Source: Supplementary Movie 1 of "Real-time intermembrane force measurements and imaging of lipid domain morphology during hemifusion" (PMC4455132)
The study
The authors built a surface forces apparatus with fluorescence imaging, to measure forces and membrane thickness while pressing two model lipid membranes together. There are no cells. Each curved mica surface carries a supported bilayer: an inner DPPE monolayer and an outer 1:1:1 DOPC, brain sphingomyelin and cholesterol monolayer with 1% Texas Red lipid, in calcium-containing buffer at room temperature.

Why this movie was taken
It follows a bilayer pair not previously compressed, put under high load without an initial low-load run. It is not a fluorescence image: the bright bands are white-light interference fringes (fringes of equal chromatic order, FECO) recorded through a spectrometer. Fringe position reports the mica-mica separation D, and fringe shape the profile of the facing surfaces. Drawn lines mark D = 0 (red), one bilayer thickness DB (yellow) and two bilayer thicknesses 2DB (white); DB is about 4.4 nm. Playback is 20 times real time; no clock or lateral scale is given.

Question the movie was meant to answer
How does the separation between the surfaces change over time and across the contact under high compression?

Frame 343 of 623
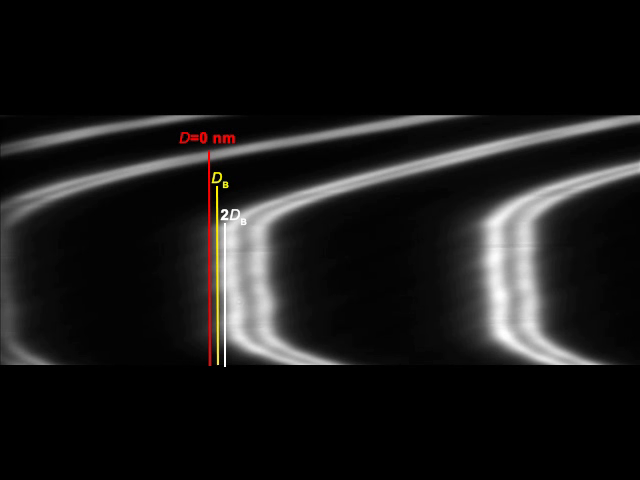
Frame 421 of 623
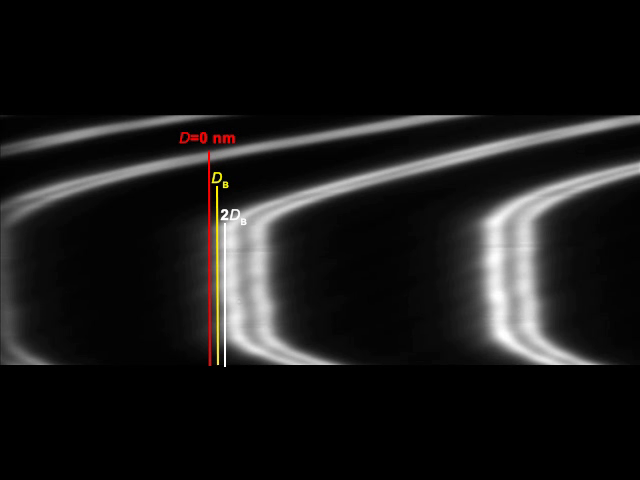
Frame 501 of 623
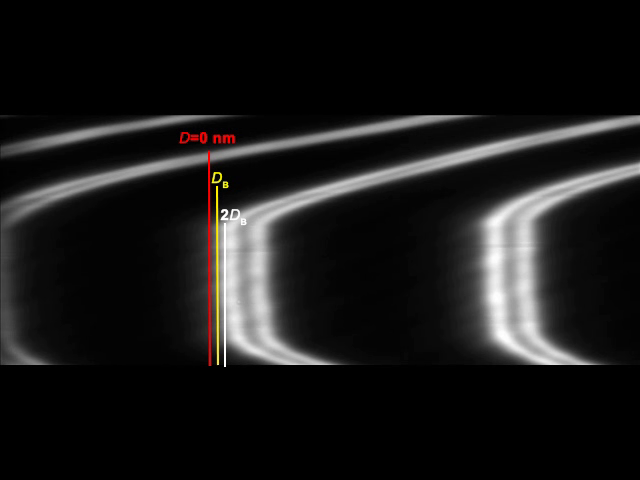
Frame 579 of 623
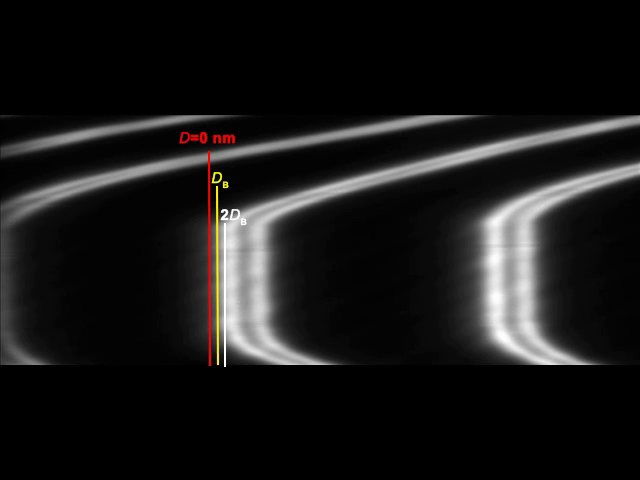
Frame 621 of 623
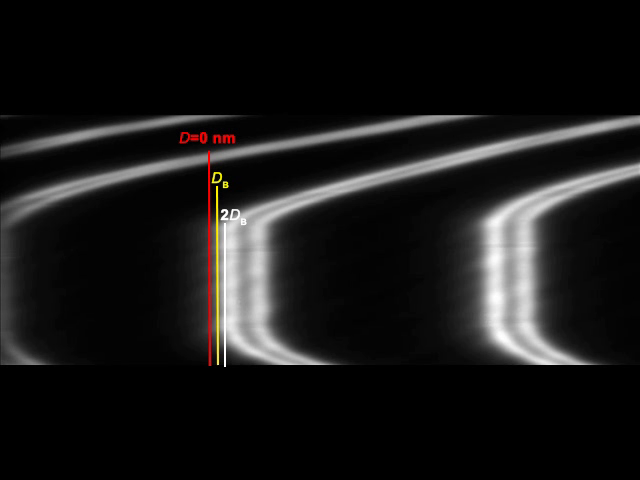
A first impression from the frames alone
The slow front speeds up as the strip ahead shortens, roughly as if front speed scales with 1/strip width. Seen: once the near edge has converted, the thick strip left ahead is about 38% of the contact at frame 343, 29% at 421, 20% at 501 and close to zero near 560 (coarse readings from the notes). The squared width falls by about 0.06, 0.044 and 0.04 over intervals of 78, 80 and 59 frames, so it is nearly linear in time. My summary called the speed nearly steady and treated the last collapse as a separate event; one drag law could cover both. Established: a confined layer pushed out under a fixed pressure difference with sliding drag moves faster as its escape path shortens. Inference: the displaced material leaves mainly ahead of the front, through the remaining strip to the far edge, and the resistance lies in that strip. Few points, one chord through a two-dimensional contact and slow tilt make this tentative.

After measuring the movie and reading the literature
Membrane-merging front quickens towards one edge only
As two pressed lipid membranes thin from two bilayers towards one, the slower-moving boundary speeds up about twofold while the strip ahead of it narrows, but the boundary on the other side of the same contact slows down, so "speed depends on remaining width" holds for one front of two and is not a general rule.

Tests that came out against the idea first. If the front is slowed by lipid draining through the strip ahead, the other front in the same contact should speed up too; it slows. A law fitted to the first part of the run over-predicts the rest by 3-6 rows. Drainage itself cannot be tested here.

Two supported bilayers under high load thin by roughly one leaflet pair. On the imaged chord the thin state starts near row 260, off the middle of the contact (rows 217-333), and spreads both ways. The far, slower front does accelerate: 1 of 2 fronts, on 2 of 2 independent fringes. Its speed is 0.09-0.10 rows per frame to frame 320, 0.11-0.12 to 460, 0.15 at 500 and about 0.2 at 540. Flank drift, a proxy for load, does not rise with it and no steps occur at codec keyframes. With the contact's outward-creeping edge measured, squared width falls almost linearly, 6.9-8.7 rows squared per frame. Constant speed is rejected (rms 0.9 against 0.3 rows), but exponential or radial laws do about as well as 1/width.

Limits. About 16% of the contact was still thick at frame 561, not nearly none. Injection of an artificial constant front shows that under-corrected drift would fake acceleration beyond about row 315, so the rise to about frame 520 is firm, that at 540-560 may be inflated, and the collapse after 570 is unresolved.

The near front slows from 0.27 to 0.13 rows per frame as its strip shrinks from 28 to 3.5 rows (its last part rests on one fringe, because the label covers the other). A simulation of uniform drag with an off-centre start predicts about threefold acceleration there. In Movie 3, 0 of 12 chords speed up into the rim, 2 of about 8 usable ones speed up mid-course, and new dark spots open ahead of the front; that evidence is mixed.

My best reading is pressure-driven drainage with unequal local resistance (about 35%); a front closing in from outside the slit (about 30%) and purely local differences (about 20%) remain open. The claim covers one front in one contact.

The paper says only that hemifusion began at the centre and moved to the edge, and plots log-like area growth for another contact. Supp. Fig. 5 shows this run had no dye and lasted 3.5 h. Accelerating squeeze-out near a contact edge is, from memory, expected for lubricants; I found no published hemifusion counterpart.

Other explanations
1. Two-dimensional closure (front arriving obliquely from outside the slit, or new nucleation ahead). For: multiple dark spots and new ones ahead of the front in Movie 3; irregular patch in Fig. 5; last rows of Movie 1 convert almost together. Against: smooth rise from about frame 340 with one step profile. About 30%.

2. Position-dependent drive or resistance alone (lipid domains, pressure profile), with no role for strip width. For: directly explains 1 front speeding and 1 slowing. Against: no domain imaging in this run; a pressure falling towards the edge alone would slow the far front. About 20%.

3. Blending of the smooth mica step with the drifting flank. Shown by injection to create false acceleration beyond about row 315 if drift is under-corrected; explains the final collapse and perhaps part of 540-560; not 340-520. About 10% as the main cause.

4. Load change: flank rates do not rise with front speed. About 3%.

5. Codec artefact: no steps at keyframes, two fringes agree. About 2%.

Functional form is not identified: exponential and radial drag fit about as well as 1/width.

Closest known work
PMC4455132 (opened; source, nearest): same experiment; reports centre-to-edge spread and log-like area growth. What is left as new: sub-pixel front positions, twofold speed-up of the far front, slowing of the near front.
PMC8840340 (opened, passages only): simulated squeeze-out of a confined argon film; same process class, no front speed against remaining width.
PMC4958918 (opened, passages only): ionic-liquid bilayers on mica, squeeze-out and "hemi-fusion" instability; the passages give no lateral front dynamics.
From memory, not found in the search and not opened: squeeze-out theory and imaging by Persson & Tosatti, Mugele & Salmeron, Becker & Mugele, in which expulsion fronts driven against sliding drag speed up near the contact edge. A lead, not a test. Searches returned no hemifusion front-speed law.

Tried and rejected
Per-row half-conversion times near the far edge: contaminated by flank drift from row 328. Fixed-edge squared-width law over the whole run: needs an edge at row 352-354, outside the contact; over-predicts. Moving-edge law, held out: still over-predicts by 3-6 rows at frame 561. Near-side "snap" at 305-309: beside a keyframe and the overlay label, not used; near-side M values after frame 234, which appear to rise to 0.31-0.44, were also excluded because of the label, so the near-side slowing at the very edge rests on R alone; M agrees up to frame 234 (0.26 to 0.21). First off-centre simulation froze numerically and was discarded; rerun with another scheme in a check. Edge acceleration in Movie 3: 0 of 12 chords. Load drift as cause.

